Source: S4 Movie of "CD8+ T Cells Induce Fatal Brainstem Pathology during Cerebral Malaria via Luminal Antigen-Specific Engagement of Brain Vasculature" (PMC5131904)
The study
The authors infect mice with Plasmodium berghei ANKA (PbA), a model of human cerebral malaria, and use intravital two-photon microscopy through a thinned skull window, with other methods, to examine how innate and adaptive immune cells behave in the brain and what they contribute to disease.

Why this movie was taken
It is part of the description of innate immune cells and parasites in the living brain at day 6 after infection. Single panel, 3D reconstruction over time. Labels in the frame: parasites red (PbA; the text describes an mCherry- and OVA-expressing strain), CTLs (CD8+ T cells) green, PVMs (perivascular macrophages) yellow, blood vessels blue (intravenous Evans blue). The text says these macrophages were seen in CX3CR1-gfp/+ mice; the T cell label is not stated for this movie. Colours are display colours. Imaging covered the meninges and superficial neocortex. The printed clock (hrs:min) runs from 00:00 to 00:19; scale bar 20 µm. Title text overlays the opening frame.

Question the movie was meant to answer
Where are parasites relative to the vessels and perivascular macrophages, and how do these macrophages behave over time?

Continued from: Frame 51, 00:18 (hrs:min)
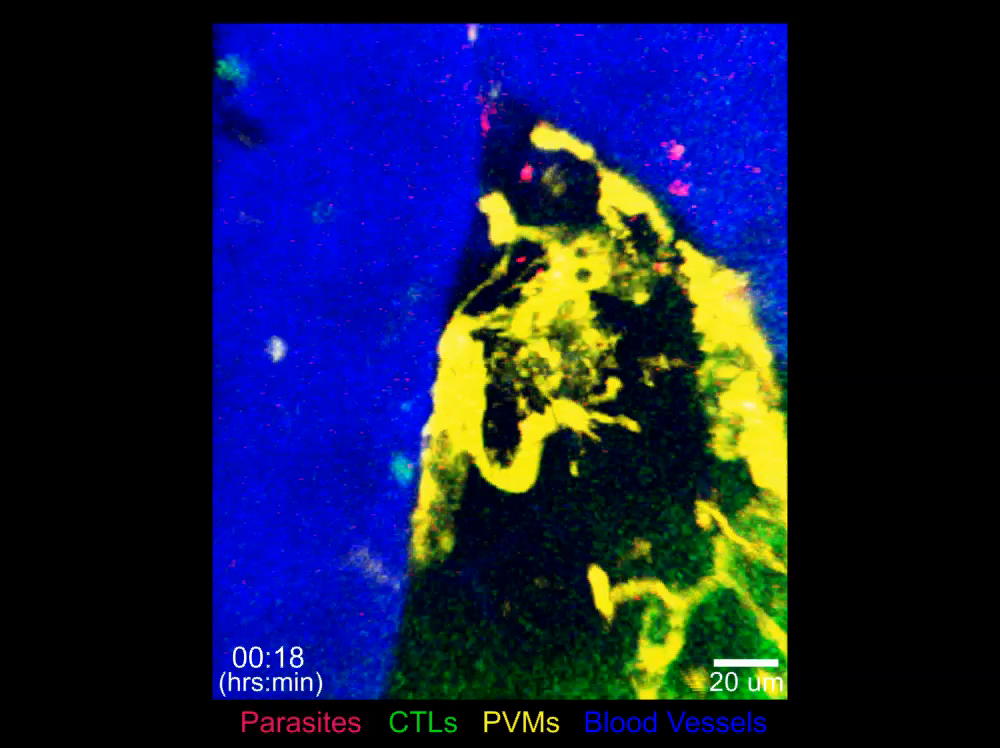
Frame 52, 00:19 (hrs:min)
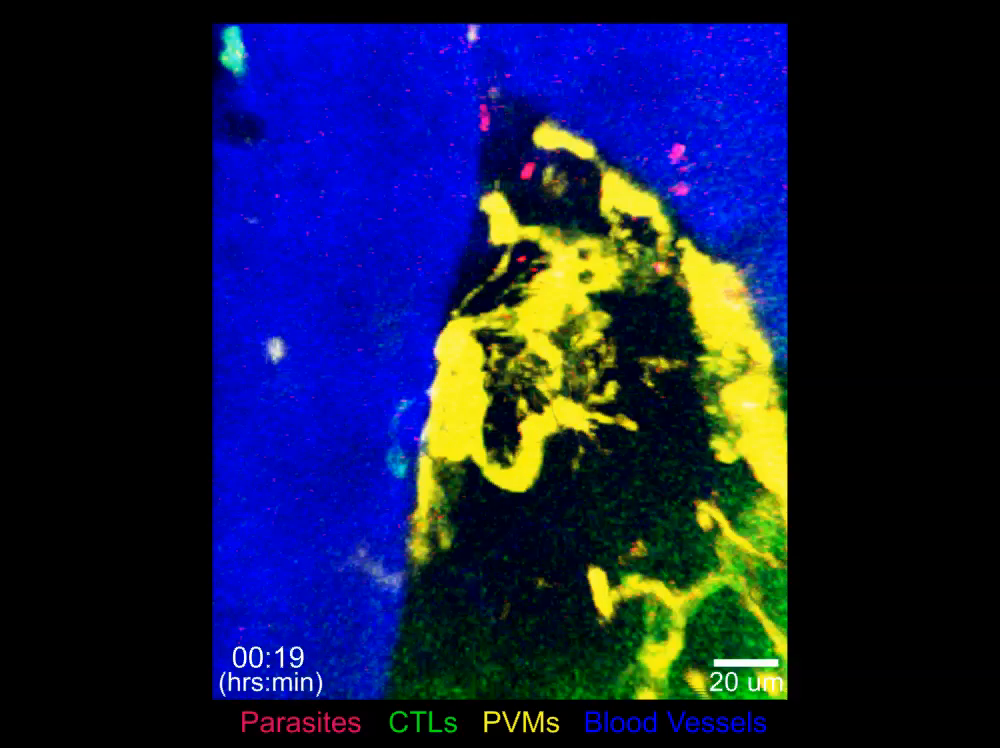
The macrophages end the movie still holding the capture site. The rounded head covers it, broadly continuous with the lining cell, and no separate parasite signal has emerged about five minutes after it was covered. The mixed-signal spot inside the head is still present but weaker again, and because it has faded and recovered before, this does not show degradation. With the tissue steady over this last minute, the lasting cover favours phagocytosis, but the projection still cannot prove internalisation.

The central macrophage continues to remodel: its mottled interior opens into darker gaps beside a denser strand leading to the lower process, while both round spaces persist. This probably reflects shifting thin folds or sheets, although a small change in depth could contribute. Parasite spots at the tip and in the process gap remain uncovered, and the vessel-side clusters stay put, so visible capture is limited to one site.

The CTL-channel cell along the wall lengthens and dims without clear net travel, or two cells overlap there. Another, out in the lumen, brightens and shifts about 6 µm. Evans blue still shows no gross leak, so how parasite material reached the perivascular side remains unseen.

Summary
Perivascular macrophages patrol tissue beside large brain-surface vessels, keeping their bodies largely in place while reshaping their edges. At 00:00, Evans blue stays mostly within the lumens, and parasite signal appears both over the vessels and in the tissue wedge. The circled parasite lies just outside a vessel margin, about 13 µm from the nearest visible macrophage, and remains there through 00:08. One macrophage probes to within 6–8 µm of it at 00:07 and largely withdraws. From 00:10, the central macrophage and the one lining the wall extend toward it, cup it by 00:13 and cover it by 00:14. No separate parasite signal emerges by 00:19, despite a tissue shift near 00:18, but a parasite-sized spot of mixed signal persists inside the covering macrophage and moves with it. Phagocytosis fits best, though internalisation and degradation are not shown and the cell responsible is unclear. Meanwhile, CTL-channel cells crawl along vessel margins, one pausing about two minutes beside parasite around 00:07–00:09. Parasite clusters at the vessels persist, and other tissue spots stay uncovered.

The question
The movie answers this partly. Parasite signal lies over or beside the vessels, where some clusters persist, and also outside the plasma-filled lumens, near or apart from macrophages (00:00 and 00:08). An unfilled capillary or a depth difference could still explain some of the tissue spots. The macrophage behaviour is clearer: cells largely stay in place, extend and withdraw processes, and converge on one parasite between 00:10 and 00:14; the site stays covered at 00:17 and 00:19. This supports perivascular phagocytosis, but projection and masking by macrophage signal leave enclosure unproven. Mixed-signal spots in other macrophages from the start could be earlier uptake, or plasma dye. One event cannot show how common capture is, or whether it protects.

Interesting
First, macrophages leave the circled parasite alone for minutes, apart from brief probing, then two converge, while spots near the tip stay uncovered. This could mean a local cue or selective recognition, or chance contact by roaming processes. I am moderately sure of directed extension. Tracking many encounters, with and without blocking phagocytic or damage-sensing receptors, would test it.

Second, CTL-channel cells crawl at roughly 10–20 µm/min and pause only briefly near parasite. They may be scanning the endothelium without stable antigen recognition. In other PbA work, perivascular CD8+ T cells were slower, and antigen-specific ones almost arrested at about 2 µm/min (PMC4643016), so position or identity may matter. I am fairly sure of the crawling. Little macrophage-channel signal in these cells favours CTLs, but does not exclude monocytes. Separate T cell and monocyte reporters, plus antigen-nonspecific T cells or MHC-I blockade, would help.

Third, parasite material lies outside the lumen without gross plasma leak here, although a companion day 6 movie shows obvious leakage. It may have crossed earlier, through a small resealed breach, or been carried by an unlabelled cell. I have low confidence in any route. Labelled endothelium and red cells, followed by electron microscopy of the same site, could distinguish these.

